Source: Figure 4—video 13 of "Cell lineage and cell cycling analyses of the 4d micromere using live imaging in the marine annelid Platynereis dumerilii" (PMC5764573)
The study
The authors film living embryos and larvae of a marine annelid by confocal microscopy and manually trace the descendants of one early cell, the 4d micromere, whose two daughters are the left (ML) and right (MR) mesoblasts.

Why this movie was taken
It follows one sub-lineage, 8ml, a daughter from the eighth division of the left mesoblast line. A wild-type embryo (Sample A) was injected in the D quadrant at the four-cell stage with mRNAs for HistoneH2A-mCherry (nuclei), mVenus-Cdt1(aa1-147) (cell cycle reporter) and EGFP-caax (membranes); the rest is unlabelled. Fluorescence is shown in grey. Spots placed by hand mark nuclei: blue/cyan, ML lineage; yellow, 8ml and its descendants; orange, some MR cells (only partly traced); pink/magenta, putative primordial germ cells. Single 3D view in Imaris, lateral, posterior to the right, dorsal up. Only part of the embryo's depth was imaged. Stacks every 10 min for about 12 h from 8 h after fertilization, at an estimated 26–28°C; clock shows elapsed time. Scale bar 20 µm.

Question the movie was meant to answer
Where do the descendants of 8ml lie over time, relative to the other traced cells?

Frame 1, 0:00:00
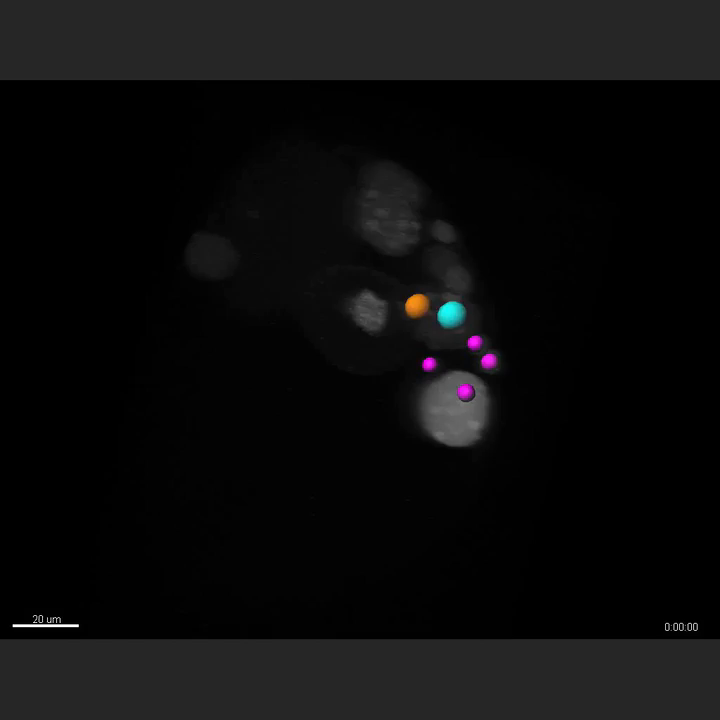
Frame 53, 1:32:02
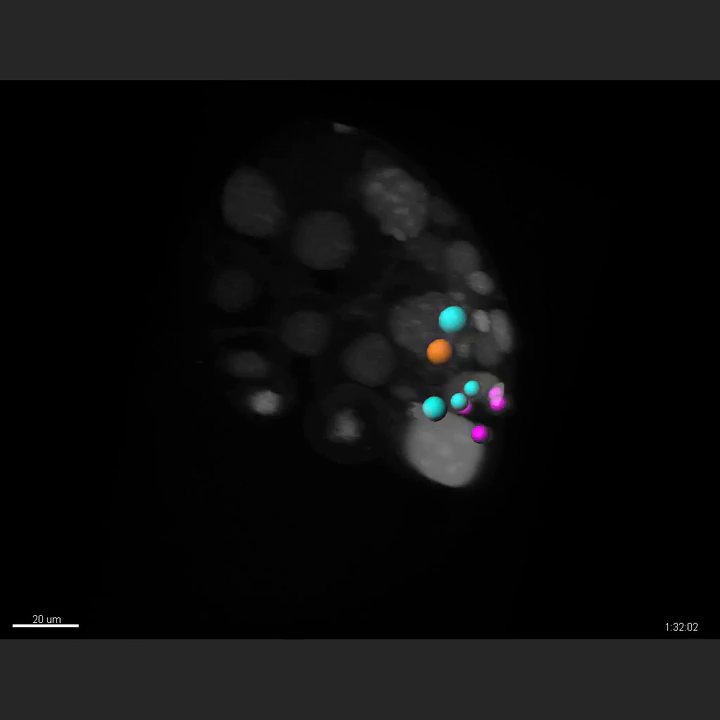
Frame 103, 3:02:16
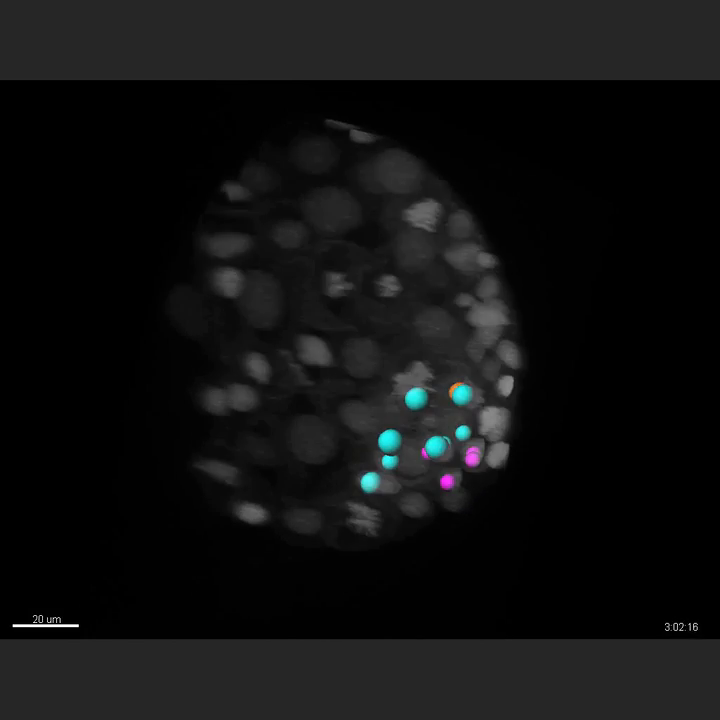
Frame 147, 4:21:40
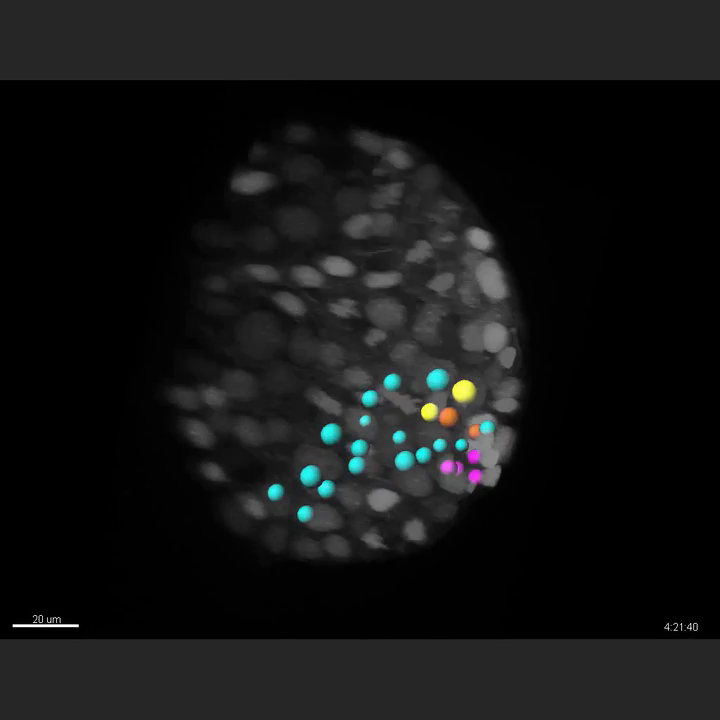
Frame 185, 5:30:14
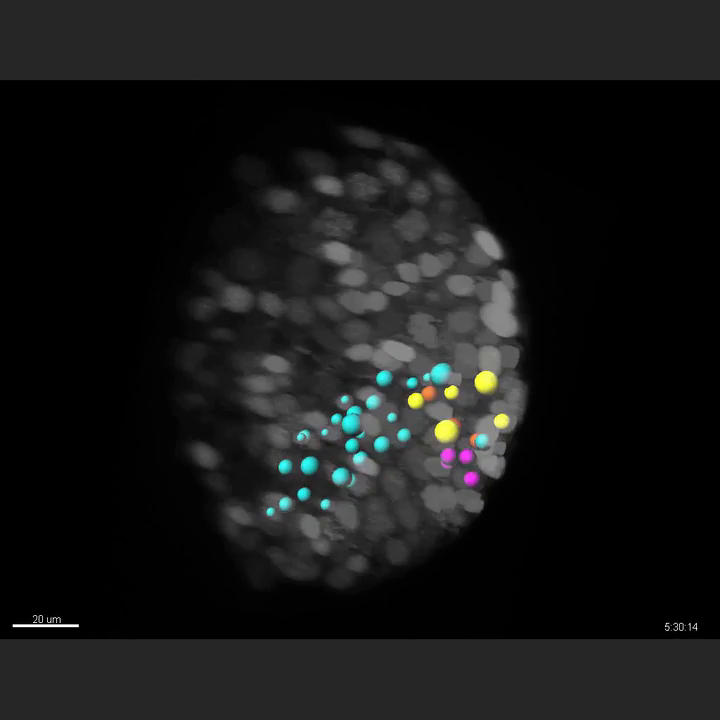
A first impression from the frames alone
Wait before first division shortens sharply with birth order, then levels off at about 50 min. Seen in the tracing: 3ml and 4ml wait more than three hours, 5ml nearly two, and 6ml, 7ml and 8ml about 50 min each. The early daughters carry smaller marks. Inference: birth size, inherited determinants or a change in ML state could set the delay. It looks more like two or three classes than a smooth gradient, which could separate early-born daughters of a different fate from the main band founders.

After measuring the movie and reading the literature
Small mesoderm founder cells wait longer to divide
In one hand-traced worm embryo, three small daughters of the left mesoderm stem-cell line waited about 3.5 to 4 hours before first dividing, a middle one nearly two, and three large ones about 50 to 60 minutes; one late-born small cell breaks the link to birth order, but whether size or fate sets the delay is untested.

Three tests that would settle the cause are missing: daughter volumes in 3D, the same waits in a second embryo or on the right side, and a change of daughter size at fixed birth order. What follows is one left side of one hand-traced embryo, unless stated.

The left mesoblast buds off a series of daughters. The first reader saw that early ones wait longer before first dividing. In 6 of 6 named daughters this holds: 3ml about 250 min, 4ml 220, 5ml 110, 6ml 50-60, 7ml 50, 8ml 50, each to about 10 min. The published tree, digitised by eye, agrees. Four further movies agree too, but share the embryo and tracing, so they check only the reading.

Birth order alone does not explain it. The first reader left out 8ML, the small remnant of the stem cell. It is born in the same division as 8ml but waits about 210 min against 50. That is one sister pair; the slow/fast contrast between these two lineages repeats in 5 of 5 sides plotted from three embryos. The authors describe 3ml and 4ml as small, 5ml and 6ml as larger, 7ml as equal to its sister, 8ml as large and 8ML as very small. So 3 of 3 small cells that divide wait 210-250 min, and 3 of 3 large cells wait 50-60, near the stem cell's own pace of 30-50 min.

Several results count against size as the cause. By rough single-plane outlines, 8ML is the smallest dividing cell yet waits less than 3ml and 4ml; 4ml looks slightly smaller than 3ml yet waits less; 5ml is only a little larger than 3ml yet waits under half as long. Pair by pair, size and birth order each have three contradictions. 3ml and 4ml divide in the same time point although born 30 min apart, which would fit a shared release. Size and fate cannot be separated, and classes cannot be told from a gradient with seven cells.

The paper draws all these waits in its lineage trees (Figs 4, 5, 7, 8), but in the passages I read does not list them or connect them to size. Its Discussion groups 3ml-8ml as fast lineages, although 3ml and 4ml start as slowly as 8ML. The nearest opened precedent is the Ilyanassa lineage, where many of the longest cycles occur in small daughters of unequal divisions. Fischer and Arendt 2013, the likely first timing of these cells, was not available to read. The pattern is real and already plotted; what remains is a modest new case of a known rule.

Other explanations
(a) Birth order or ageing of the ML state alone: fits the six cells it was proposed for (3ml-8ml, no pair reversed beyond the time error), fails on the 8ml/8ML pair (1 of 1 sister pairs measured) and on 8ML against 5ml, 6ml, 7ml; about 10% as sole cause. It may still contribute. (b) Inherited determinants or fate independent of size: fits germ-cell precursors (no division), 3ml/4ml (probable head mesoderm), 5ml-8ml (segments) and 8ML (growth zone); size and fate are confounded in all cells; about 45%. (c) Size as cause: about 35%. (d) Stage-wide or external release: for, 3ml and 4ml divide in the same time point (1 of 1 such pair); against, 8ML divides over 2 h later; about 10%, possibly in addition. (e) Tracing error: clock, tree and Fig 6 agree, but all come from one hand tracing; under 5%. Discrete classes or a gradient: cannot tell from seven cells, with 5ml in between.

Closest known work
Nearest opened: PMC2676505, Ilyanassa lineage (passages): many of the longest cell cycles occur in small daughters of highly asymmetric divisions; within-tier longer cycles that correlate with volume always go with less cytoplasm; small 4d daughters with small nuclei were never seen to divide. Same rule, in a snail and mostly ectoderm. PMC5764573 (opened): same embryo, plots waits and describes sizes without joining them. PMC5725810, Platynereis unequal division (passages): nothing on waits. PMC4309120, C. elegans cycle duration against volume (abstract only). Fischer and Arendt 2013 probably timed much of this series first; not found in the open search and not read. Leech cell-cycle work (Bissen and Weisblat 1989) seen only as cited. Left as new: joining wait and size within the Platynereis mesoblast series, with 8ml/8ML separating birth order from wait, and noting that 3ml/4ml start as slowly as 8ML.

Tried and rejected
Automatic spot counting by colour miscounted overlapping spots; divisions read by eye with the clock instead. Spot size as a size measure: hand-set, rejected. Clock inset wrongly cropped; corrected in checks. Fig 3-video 1 for volumes: projection, not usable. Size ranking as a test against birth order: ties (3 discordant pairs each), so not used as proof. Videos of samples B and C not opened because the five-movie allowance was spent on Sample A; they are untraced.

